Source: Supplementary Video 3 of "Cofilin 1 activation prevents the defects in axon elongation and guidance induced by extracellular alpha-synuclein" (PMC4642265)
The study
The authors culture hippocampal neurons from embryonic day 18 mice and test how alpha-synuclein added to the medium affects actin dynamics, axon growth, axon turning and the response to axon injury, and what part the actin-binding protein cofilin 1 plays.

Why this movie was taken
It is part of the description of the injury method. A neuron at 2 days in vitro was hit in the axon with a low-power pulsed UVA laser (355 nm), set to make a partial lesion rather than cut the axon, and filming began immediately afterwards. No alpha-synuclein treatment is mentioned for this cell. Single panel, transmitted light, 40x objective, with no fluorescent marker. The black arrow marks the lesion area. Scale bar 5 µm. The legend gives 10 frames per s, which is probably playback speed; the methods give 1 or 2 min between frames for long-term imaging, so the real interval is unsure. No clock is printed.

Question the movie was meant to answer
What happens at the lesion area, and along the rest of the axon and its tip, after a partial laser injury?

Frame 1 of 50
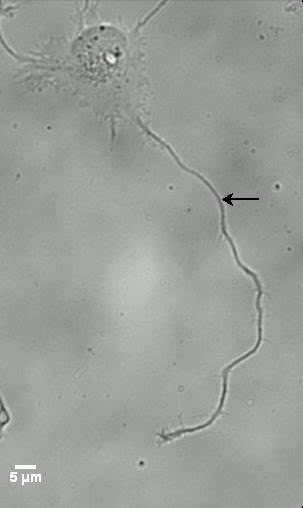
This young hippocampal neuron, two days in culture, has already polarised: its rounded, granule-filled soma sits in a thin, ruffled fringe of spread membrane, with shorter processes nearby, while one much longer neurite, the axon, runs roughly 100 µm to a small growth cone. In such axons, bundled microtubules support the shaft and carry motor-driven cargo from the soma, and beneath the membrane a spectrin-actin cortex resists tension. At the tip, actin assembly pushes out filopodia while cofilin severs and recycles older filaments, and adhesion lets the growth cone pull on the shaft.

The laser has just struck about a quarter to a third of the way along. In the companion recording of the hit, this axon thins at the target without being cut. A partial injury probably admits calcium and disrupts cytoskeleton locally, so the test is whether the damage stays local, seals, or makes the distal axon and growth cone fail.

For now the axon remains in one piece, without gap, swelling or beading at the lesion. The shaft is palest over the last 15 µm or so before the lesion, which may be that thinning, though it is too slender for its width to be read reliably. About 20 µm beyond the lesion a slightly thickened stretch bears fine filopodia, and could be an actin wave already under way. The growth cone is still attached, narrow, with several short filopodia.

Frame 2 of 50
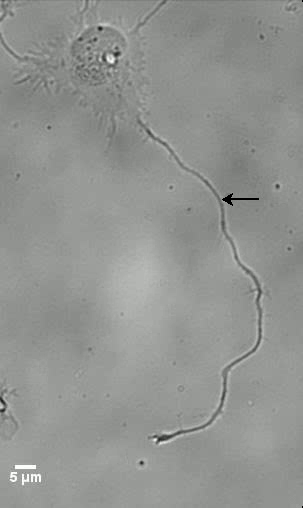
The axon has so far held together at the lesion, while actin-rich structures elsewhere are remodelling. The shaft under the arrow keeps its course, with no swelling or gap, so any damage there remains hidden.

At the tip, the growth cone has gone from a splayed set of fine filopodia to a denser, more compact form, with its leading point about 2 µm further on. Filopodia have probably been withdrawn or folded in as the cone thickened. That could be normal consolidation during advance or an early distal response to injury, but it is not retraction. On the distal shaft, the thickened stretch about 20 µm beyond the lesion now reaches roughly 5 µm farther out, where filopodia have burst out on both sides of a bend. That is how a small actin wave moving toward the tip would look. Radial ribs also stand out more in the soma's fringe.

A neighbouring structure, apparently not hit, has spread a rounded veil several micrometres wide, so such remodelling need not reflect the wound. At usual lamellipodial speeds, this fits a minute or so between frames, not a tenth of a second.

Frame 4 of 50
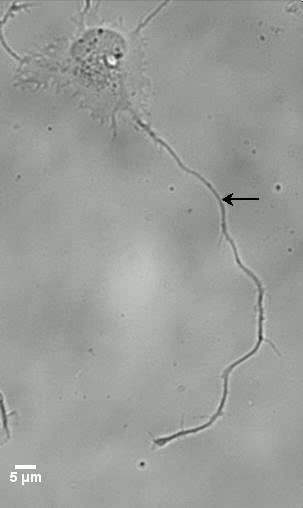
The axon is carrying an actin wave toward its tip beyond a lesion site that stays continuous. The thickened stretch that bore filopodia at the first distal bend has moved about 10 µm outward in two frames, and its side filopodia have gone with it: those at the bend disappeared, others appeared along the straight stretch, and one about 5 µm long now projects at the next bend. The swelling of the shaft and the filopodia travel together, which favours one wave over independent filopodia. Actin waves in cultured hippocampal neurons move at 2–3 µm per minute, nearly always outward (PMC4805541), so frames are probably a minute or two apart. This wave lies beyond the lesion, so it has not had to cross it during the movie.

A fine filopodium has grown about 8 µm beyond the lesion, and the axon's base has thickened and roughened with short protrusions, possibly a second wave starting.

The growth cone's leading edge has pulled back slightly into a compact club with thin filopodia, so its earlier advance has not been sustained. The neighbour's veil also collapsed, so such cycling occurs without injury.

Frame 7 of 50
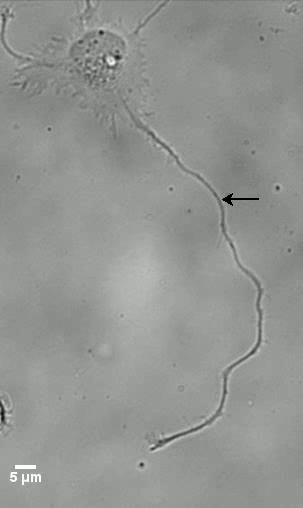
The growth cone is still cycling through protrusion and withdrawal, so the axon beyond the lesion retains working actin and adhesions. The compact club first swung into a sharp elbow, with a stiff arm about 5 µm long pointing back toward the soma side. It then straightened into a forward point with a thin curved veil and a side filopodium, and finally pulled in to a narrow tip with a small ruffle on one flank. The net gain is only a micrometre or two: it is searching rather than advancing or collapsing.

The actin wave on the distal shaft has lost its long side filopodium but not its swelling. The dark, thickened stretch paused at the bend and then rounded it, reaching about 39 µm beyond the lesion. Near the soma, the roughened base has become a second thickening with short protrusions, whose front has moved several micrometres outward but is still more than 10 µm short of the lesion. Meanwhile a small dark density just on the soma side of the lesion has crept about 3 µm back toward the soma, perhaps cargo being returned.

The lesion remains continuous and without swelling. The neighbour's tip is equally restless, so the cone's remodelling need not be an injury response.

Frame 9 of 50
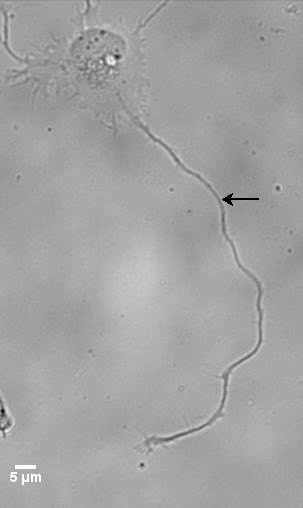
The growth cone has gone back to exploring, so the axon beyond the lesion can still build new actin protrusions. Its stiff point from before was replaced by a straighter tip fringed with short filopodia on both sides, which then opened into a thin, splayed fan. The finest edge now reaches 2 to 3 µm farther than before, but the dense core has barely moved. Actin is therefore probably probing ahead without microtubules having followed to consolidate growth.

The wave on the distal shaft has travelled on along the oblique stretch to the next bend, almost 50 µm beyond the lesion, where the shaft is broadened and a side filopodium has appeared. Fine filopodia nearer the tip arose ahead of it, so local assembly goes on as well. The second thickening, near the soma, has faded before reaching the lesion. This movie cannot say whether it stopped because of the injury or simply died out. Filopodia around the soma lengthened and then partly shortened, and the fine filopodium just beyond the lesion has faded.

The lesion still shows no swelling or break. The unhit neighbour's tip extended and then thickened over the same interval, so the cone's activity needs no injury signal.

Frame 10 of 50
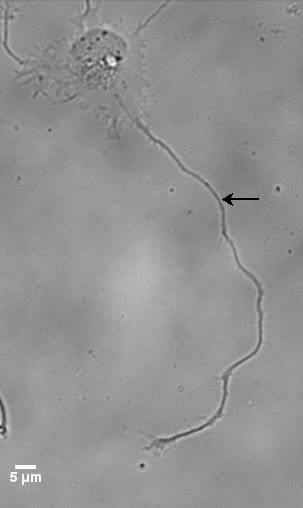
The growth cone has withdrawn its splayed fan and is probing in a new arrangement, so the thin protrusion seen last time was not stabilised. Its finest front edge has pulled back about 2 µm. The tip is now forked, with a denser arm angled to one side, a fine filopodium on the other, and a small ruffled veil along the flank of the angled arm. This fits actin at the front being taken down and rebuilt nearby, probably through retrograde flow and filament turnover, before microtubules could enter and consolidate an advance. The distal shaft keeps its thickness and course, so this is local remodelling at the tip rather than retraction of the axon.

The lesion is still continuous and unswollen. The filopodia and ribs in the soma's fringe have rearranged again, and the unhit neighbour's broad tip has narrowed to a slim process with a small knob, so similar withdrawal is happening without a laser hit.

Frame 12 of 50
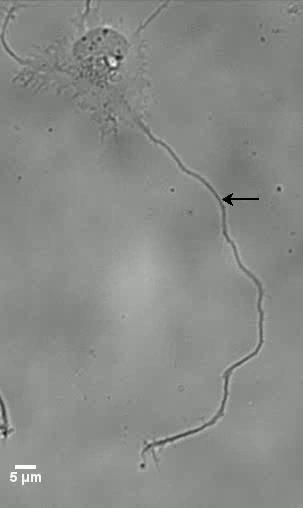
The growth cone is redirecting its actin assembly to one side, so the axon beyond the lesion can still steer its tip. The angled arm and its ruffled flank swung further to that side, then narrowed into a hook bent sharply from the shaft, with a side filopodium about 5 µm long just behind it. The forward filopodium on the opposite side dwindled to a stub. Filaments were probably bundled from the veil on one side while those on the other were dismantled. This is a change of direction without clear elongation, because the dense axon still ends in almost the same place; whether the bend lasts will show if microtubules follow.

Near the axon's base, the soma's fringe briefly raised a rounded ruffle that soon gave way to short filopodia. The unhit neighbour likewise opened a small veil and replaced it with spikes.

The lesion remains continuous and even in calibre, so the injury still has no visible local effect.

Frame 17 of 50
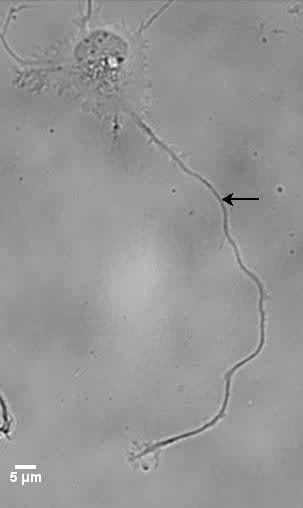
The axon has launched a new actin wave from its base while the growth cone resumes forward exploration. Nearer the soma, a small curled ruffle appeared beside the axon's base, and the tuft of short protrusions has since moved outward along the shaft, about 8 µm in three frames. It now lies some 14 µm before the lesion, so it is the first wave in this movie that can test whether the injured stretch lets one pass.

The growth cone abandoned its sideways turn, so the hook was a transient probe. The bend gave way almost at once to a straight tip with a veil on the opposite flank, which forked, narrowed, and opened into a fan of short filopodia and thin membrane on both sides. The dense axon now reaches about 2 µm farther, suggesting that microtubules may have begun to follow the actin. Earlier fans collapsed, so this gain needs to persist.

A dark spot appeared just on the soma side of the lesion and then moved about 3 µm toward the soma over two frames, fading as it went. It is probably cargo or a local density travelling back, not a swelling of the wound, which stays continuous. A fine filopodium has returned about 8 µm beyond the wound. The unhit neighbour kept exchanging spikes and veils.

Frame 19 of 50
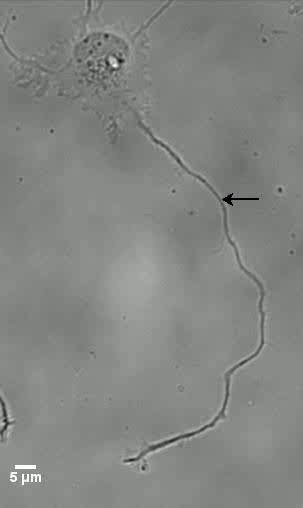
The growth cone has traded its exploratory fan for a slim, dense point, and the axon's gain has held so far. The fan first resolved into a forked tip with a looped edge and fine filopodia on the flank behind it. The fork and most of those filopodia then disappeared, leaving a nearly bare tip bent slightly at its base. The dense part now ends roughly 3 µm beyond its earlier position, where before there was only thin membrane. Microtubules may have followed the actin into this region, but bundled actin or folded membrane could look equally dense, so consolidation is not yet proven.

The actin wave is still moving toward the lesion. Its protrusions have become shorter, but they and the darker, thicker shaft around them have advanced a few micrometres, to about 12 µm before the wound, and the shaft behind them stays dense. In other hippocampal neurons the neurite likewise gains volume in and behind a wave (PMC4805541).

The fine filopodium just beyond the lesion persists and has curled. The lesion stays continuous and unswollen. The unhit neighbour swapped its veil for a stout side spike, then largely withdrew it, so equally fast turnover occurs without a hit.

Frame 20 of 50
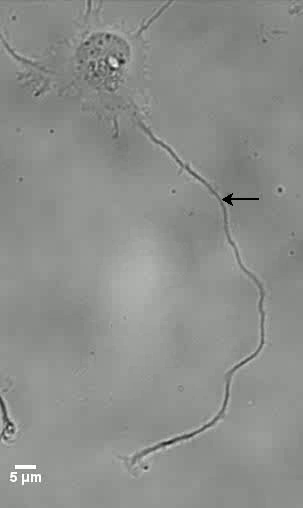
The growth cone has unfolded again, and the slim point it had formed was not a stable extension. Thin, splayed membrane and fine filopodia now occupy that place, and the dense axon ends roughly 2 µm farther back, while the faintest filopodia still reach about as far as the point did. This weakens my earlier suggestion that microtubules had followed the actin: the dense point was more likely bundled actin or folded membrane, which has now spread out or been dismantled. Microtubules could also have entered and withdrawn.

The actin wave has advanced again and lies about 10 µm before the lesion, as a dark, thickened stretch with short protrusions on both sides. The shaft just behind the growth cone has meanwhile lost its remaining small spikes. The curled filopodium just beyond the wound has faded, and the ruffle near the axon's base has narrowed to a slim stalk.

The lesion stays continuous and unswollen as the wave approaches. The unhit neighbour's tip has rounded into a looped, folded ending, so comparable remodelling still occurs without a hit.

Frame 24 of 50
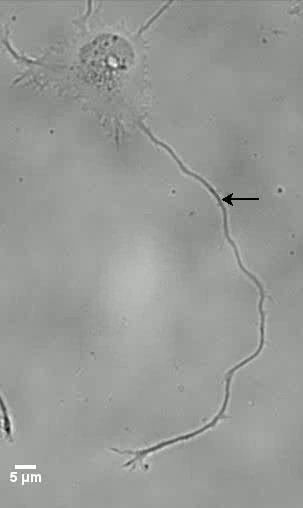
An actin wave has passed through the injured stretch. Its protrusions stood about 6 µm before the lesion, and one frame later on the far side, about 3 µm beyond it, while the thickened, darker shaft filled in across the lesion itself. The wound therefore did not block the wave, so membrane and cortex there can still support actin assembly. The shaft before and through the lesion is now darker than it was, as expected if the wave brings volume or cytoskeleton with it. That would suit repair, although nothing here reports sealing.

The growth cone is still rebuilding its actin without lasting elongation, concentrating a broad fringe into a few distinct arms. It narrowed to a ruffled point, fanned out several filopodia, shortened them, and then forked into a thin forward filopodium about 6 µm long and a stouter arm to one side. The shaft splits no farther ahead than where it ended, so neither arm has yet been consolidated as a new course. New spikes also line two distal bends.

The lesion remains continuous. The soma's stalk-like ruffle has given way to several radiating filopodia, and the unhit neighbour's loop opened into spikes and then narrowed to a dense point.

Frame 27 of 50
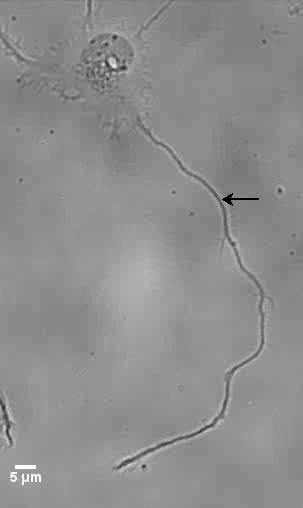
The axon has resolved its fork by keeping the stouter side arm and dismantling the forward filopodium. The forward filopodium disappeared first, as a ruffled swelling formed at the old fork. That swelling then smoothed into an evenly thick shaft, which now runs along the arm's course and ends about 6 µm past the fork and 2 µm beyond the arm's former tip.

This is the strongest sign yet of real elongation with a change of course. Microtubules probably entered the favoured arm while actin elsewhere was disassembled, although bundled actin could look similar, and an earlier dense point unfolded again. The blunt, nearly bare tip could also mean that the growth cone has collapsed without the axon retracting.

The actin wave has left the lesion behind. Its protrusions rose about 5 µm beyond the wound, and its front is now a dense bead about 10 µm beyond it, beside a filopodium at the site, about 8 µm out, where one has grown before. Since it left the base it has averaged nearly 3 µm per frame, with no lasting hold-up at the lesion. The filopodium that lengthened and curled at a farther bend lies well ahead of the wave, so it is separate local assembly.

The lesion stays continuous and unswollen. The unhit neighbour grew and withdrew a stout side arm, so its remodelling continues too.

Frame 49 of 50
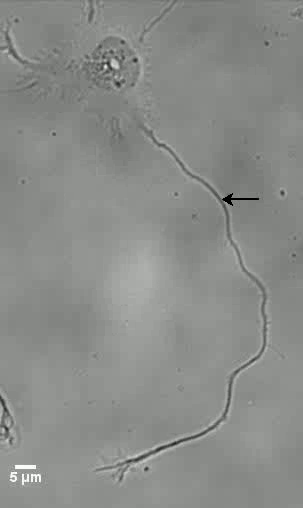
The axon has carried the actin wave on from the lesion toward its tip, while the growth cone stayed active but gained little ground. The thickened stretch passed about 16 µm beyond the wound, then 31 and 45 µm, and faded some 60 µm out, near the last bends. Later another thickening with protrusions left the base and came within a few micrometres of the lesion, so the injured axon keeps being supplied with waves.

The growth cone reopened, so the blunt tip was a pause rather than the collapse I considered. It hooked, spread wide fans and swapped arms repeatedly, and now carries a slender forward arm, a stouter side arm and several fine filopodia. The forward arm reaches about 5 µm beyond the old tip, but the thick shaft splits 2 to 3 µm behind where it ended, so the axon has held its earlier gain without adding to it.

The filopodium 8 µm beyond the lesion regrew into a stout side process about 7 µm long, like a trial branch, and was then withdrawn.

In the soma, the smooth dome with dark spots, probably the nucleus, has turned by about 65 degrees around a nearly fixed bright inclusion, and the granular organelles have shifted to the side away from the axon.

The lesion remains continuous and unswollen. The unhit neighbour still remodels too.

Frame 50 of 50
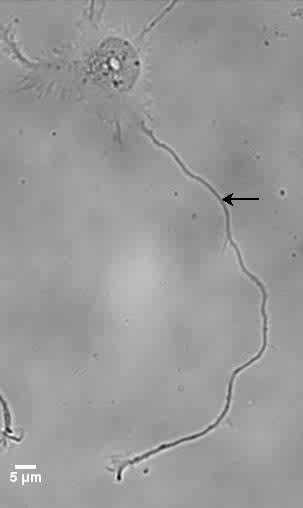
The growth cone has switched arms at the fork, so the forward course was still provisional. The forward arm has been dismantled, leaving a short, thin fringe whose edge lies roughly 3 µm behind its former tip. Meanwhile the side arm has become thicker and denser without getting longer, making a sharp hook at the axon's end. Actin was probably disassembled or swept back in one arm and bundled in the other. Microtubules could have entered the hook, but earlier dense tips unfolded again, so the final direction remains open.

On the shaft, the filopodium at the farther bend has shrunk almost to nothing, while a fine one has reappeared about 8 µm beyond the lesion, at the spot where one has grown several times before. Something there, perhaps an adhesion or a leftover actin patch, probably favours new protrusion.

The lesion ends the movie continuous and unswollen, with an active tip beyond it and at least one actin wave having passed through. This partial hit therefore caused no visible degeneration or lasting retraction, although hidden damage or repair cannot be excluded. The unhit neighbour reshaped its looped tip into a hooked arm just as quickly.

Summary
A young hippocampal axon sends actin waves from soma to tip, and its growth cone builds filopodia and veils and takes them down again. The shaft follows when a protrusion is consolidated.

After the hit, the axon was continuous with a small attached growth cone. One actin wave was already beyond the lesion and moved from about 20 to almost 50 µm past it (frames 1–9). A second thickening near the soma faded before reaching the lesion. A new wave left the base around frame 14, crossed the lesion in frames 21–25 and travelled on to about 60 µm beyond it by frame 38. Another approached the lesion near the end (frames 41–47).

The tip crept forward about 5 µm by frame 12, then gained more in two spurts (frames 14–19 and 24–26), about 12–13 µm in all against fixed debris. From frame 26 on it spread fans and swapped arms without net gain. The crossing wave averaged nearly 3 µm per frame; with the 2–3 µm per minute known for such waves (PMC4805541), frames are probably 1–1.5 min apart and the movie roughly 50–75 min.

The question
After this partial hit, the lesion stayed continuous, with no gap, lasting swelling or beading, and it let an actin wave through (frames 21–27). The companion recording shows thinning at the target. Here the stretch from about 17 µm before the lesion up to it began pale and was about 30% darker after the wave, while the distal shaft changed little. That fits refilling or healing, but width is near the resolution limit and focus may contribute. The distal axon did not bead or retract, and its cone kept working. In another movie, a neuron with no lesion carries a wave at a similar 3 µm per frame, so the injury did not clearly slow this one.

The movie argues against severing or visible degeneration over this period. It cannot show whether membrane or microtubules were broken and resealed, whether injury triggered the waves, or whether growth slowed. It is one cell without a matched control, and late failure is untested.

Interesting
First, the probable nucleus turned by about 80 degrees in place, mostly after frame 25, around a nearly fixed bright inclusion, while granular organelles moved to the side away from the axon and the soma's edge shifted about 2 µm. The rotation is clear; the cause is a guess, perhaps dynein pulling through microtubules. Labelling nucleus and centrosome, with dynein inhibition and unhit controls, would test it.

Second, waves and growth were out of step. Elsewhere the tip retracts while a wave travels and extends after it arrives (PMC5372798). Here the last spurt came while the wave was just past the lesion, the tip then stalled as it travelled, and wide fans opened around frames 41–47 without net gain. The first wave may have fed the first spurt. The timing is clear, the link is not. LifeAct and EB3 imaging with waves started locally by light would test it.

Third, a filopodium kept returning about 8 µm beyond the lesion and briefly became a 7 µm side process (frames 31–37). It was already there at the hit, so injury need not have created it. It may mark an adhesion or actin patch that could seed a branch; adhesion imaging, and lesions at other distances, would test it.

